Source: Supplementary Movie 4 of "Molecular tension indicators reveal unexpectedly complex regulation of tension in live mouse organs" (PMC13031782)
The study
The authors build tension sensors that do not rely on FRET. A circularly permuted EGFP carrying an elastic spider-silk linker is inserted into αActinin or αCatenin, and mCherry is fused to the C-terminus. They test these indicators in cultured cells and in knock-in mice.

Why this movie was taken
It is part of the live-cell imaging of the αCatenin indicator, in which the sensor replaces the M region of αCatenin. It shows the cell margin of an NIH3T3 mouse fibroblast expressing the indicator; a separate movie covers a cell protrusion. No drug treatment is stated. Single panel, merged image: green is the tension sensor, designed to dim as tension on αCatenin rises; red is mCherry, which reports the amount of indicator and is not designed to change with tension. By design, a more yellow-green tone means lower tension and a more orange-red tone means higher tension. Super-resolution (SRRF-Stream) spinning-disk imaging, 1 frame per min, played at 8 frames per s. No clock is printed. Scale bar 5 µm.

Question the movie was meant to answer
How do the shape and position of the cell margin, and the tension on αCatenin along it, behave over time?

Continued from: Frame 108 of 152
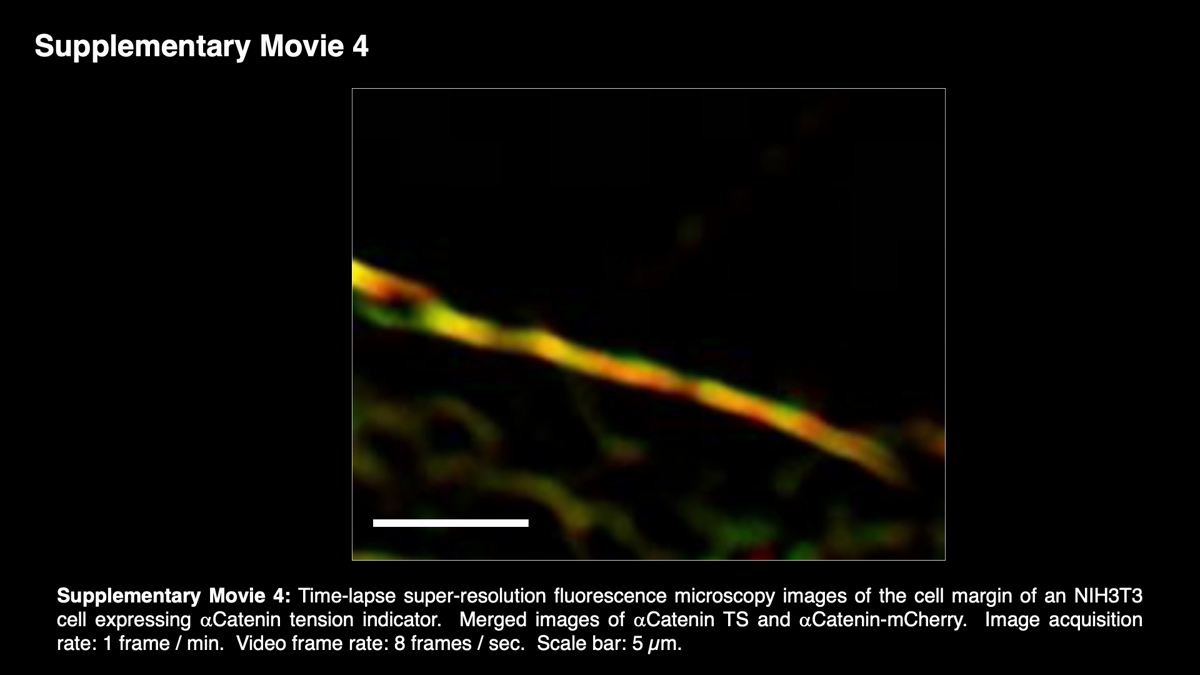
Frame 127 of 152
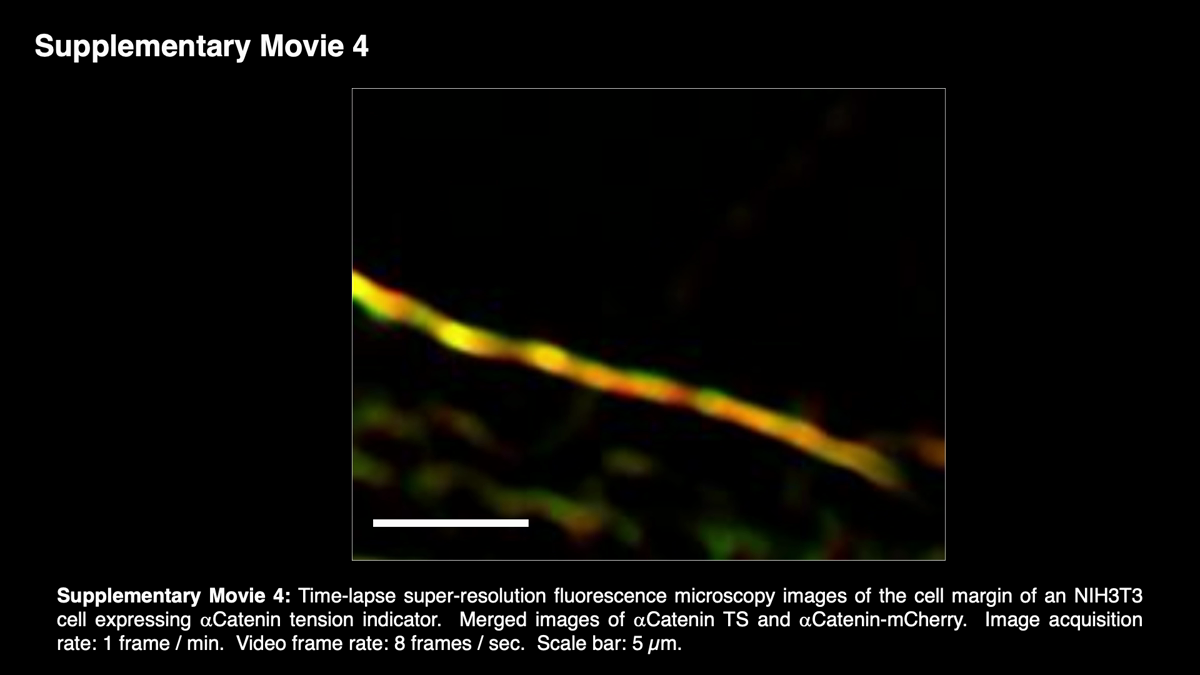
The fibroblast merges its two αCatenin cords, so the margin now shows one continuous bundle. The loop beside the Y node stays open through most of the interval; the inner branch thins away from the node, and then the two limbs, still some 0.8 µm apart, come together within about one acquisition and remain together in the next. Slow approach thus gave way to rapid lateral capture. Transverse actin arcs are known to fuse into thicker contractile bundles during inward flow (PMC7109629), which fits, though neither actin nor myosin was imaged.

Here the sensor-rich inner branch and mCherry-dominated outer limb give way to an intermediate balance. The two limbs summed had almost this same balance just before merging, so overlap alone explains it and changed tension is not shown. Elsewhere, mCherry-dominated patches still fluctuate without a trend.

After an initial pause the margin moves again, about 0.5–0.65 µm on the branched side and 0.3–0.4 µm along the rest; the interior spot behind it moves nearly as far. The interior strand linked to mid-cord loses continuity, making it a doubtful lasting load path. Outside, the faint beads keep travelling about 2 µm inward along their line, roughly 0.4 µm/min, while the line itself shifts by about 0.7 µm. Inward flow in a lamella and transport along a loose fibre therefore both remain possible.

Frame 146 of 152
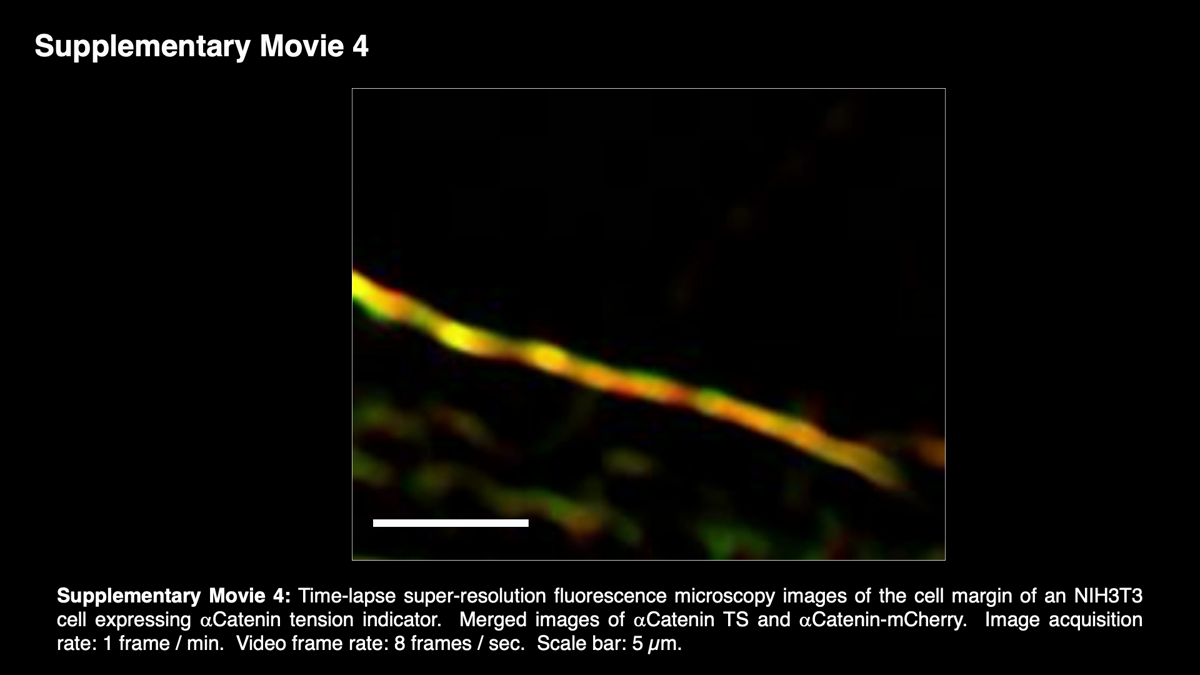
The fibroblast shows no visible change over this interval. The merged αCatenin bundle, the faint strand at mid-cord, the interior meshwork and even the dim beads outside all repeat in fine detail. The margin was still moving and the meshwork still rearranging just before, so this is most likely the last acquired image being held, as at the start of the movie, and not a cell that has stopped.

Margin arrest and a sustained tension pattern therefore cannot be inferred here. The mCherry-dominated patches midway along the cord and the sensor-rich spots beside them are one moment of a balance that had been fluctuating, and the brightest nodes now reach the top of the display range, so their balance is the least reliable.

The merged bundle rests on only two successive acquisitions, and the branch link had thinned and re-formed earlier, so whether the closure lasts is unknown. The movie supports faster early retraction, then slow inward creep with a pause and bundle merging, without a clear sustained cord-wide rise in αCatenin tension.

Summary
ΑCatenin binds F-actin, directly and through cadherin–β-catenin complexes, so contractile actin can load it; sensor dimming relative to mCherry reports that load. The fibroblast began with two αCatenin cords about 2 µm apart (frame 1). After a held opening, the main cord moved inward by about 2.2–3 µm in all: roughly 0.13 µm/min up to frame 59, then about half that, with a pause around frames 100–112 and renewed movement by frame 127. The interior also moved inward, by about 0.5 µm deep in the cell and up to 1.7 µm just behind the cord, so the margin's own retraction was nearer 1–2 µm, and the largest single step (frame 59) was mostly shared by the whole field. The kink and bent far end straightened. The inner cord lost its end and joined the main cord in a Y by frame 47; the fork narrowed until one bundle was visible by frame 127. Actomyosin contraction with crosslinking probably drove this, but neither was imaged. The interior meshwork kept rearranging. The movie holds 28 distinct images, so it spans about 27 minutes of cell time at the stated interval, not 152.

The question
Partly answered. Shape and position are clear: the margin retracts unevenly, slows, straightens and gathers two cords into one (frames 1, 47, 59, 108, 146). Tension is less clear. Along the main cord the indicator's balance varies over a micrometre or so, dips briefly toward mCherry just after frame 59, and otherwise shows no sustained rise or fall that follows retraction speed. The one sustained change is local: where the cords lie side by side, the outer limb shifts toward mCherry and the inner branch toward sensor until they merge. A constant channel offset, display clipping late on, overlapping bundles and the reconstruction, which can lack signal linearity (PMC10703683), all limit the ratio, and no tension-insensitive control or drug treatment is shown. The held first and last images say nothing about stability.

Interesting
1. Bundle merging with diverging limbs. The inner branch goes from nearly the same balance as the outer limb to about three times its sensor-to-mCherry ratio, while the two summed stay almost constant and match the merged bundle. A slack bundle may be captured by a loaded one, or the reconstruction may divide the two colours unequally between close neighbours. The merging is fairly certain, the load difference low to moderate. Test: repeat the ratio on unreconstructed images, with F-actin and myosin II, with and without blebbistatin.

2. Recurring tension patches. Sensor-rich spots near the former kink and midway along the cord recur at similar positions as it moves (frames 59, 108, 146), and in later images they coincide with the brightest nodes. They could mark crosslinking nodes or adhesion sites that shield αCatenin from load, or a brightness-dependent error in the ratio. Low to moderate confidence. Test: ratio kymographs against a tension-insensitive control, with α-actinin, vinculin or paxillin co-imaged.

3. αCatenin moving beyond the cord, without an evident partner cell. A continuous cord borders an almost empty region, where a rod breaks into beads that travel inward along their line at about 0.4 µm/min, even while the cord pauses. Outside junctions, αCatenin dimers can link F-actin to the membrane (PMC10020564), so the beads may ride actin flow in a thin lamella or lie on a retraction fibre. Bead movement is fairly certain, its cause low confidence: an unlabelled neighbour is possible. Test: membrane dye, F-actin, cadherin and β-catenin staining, and an actin-binding-deficient αCatenin.

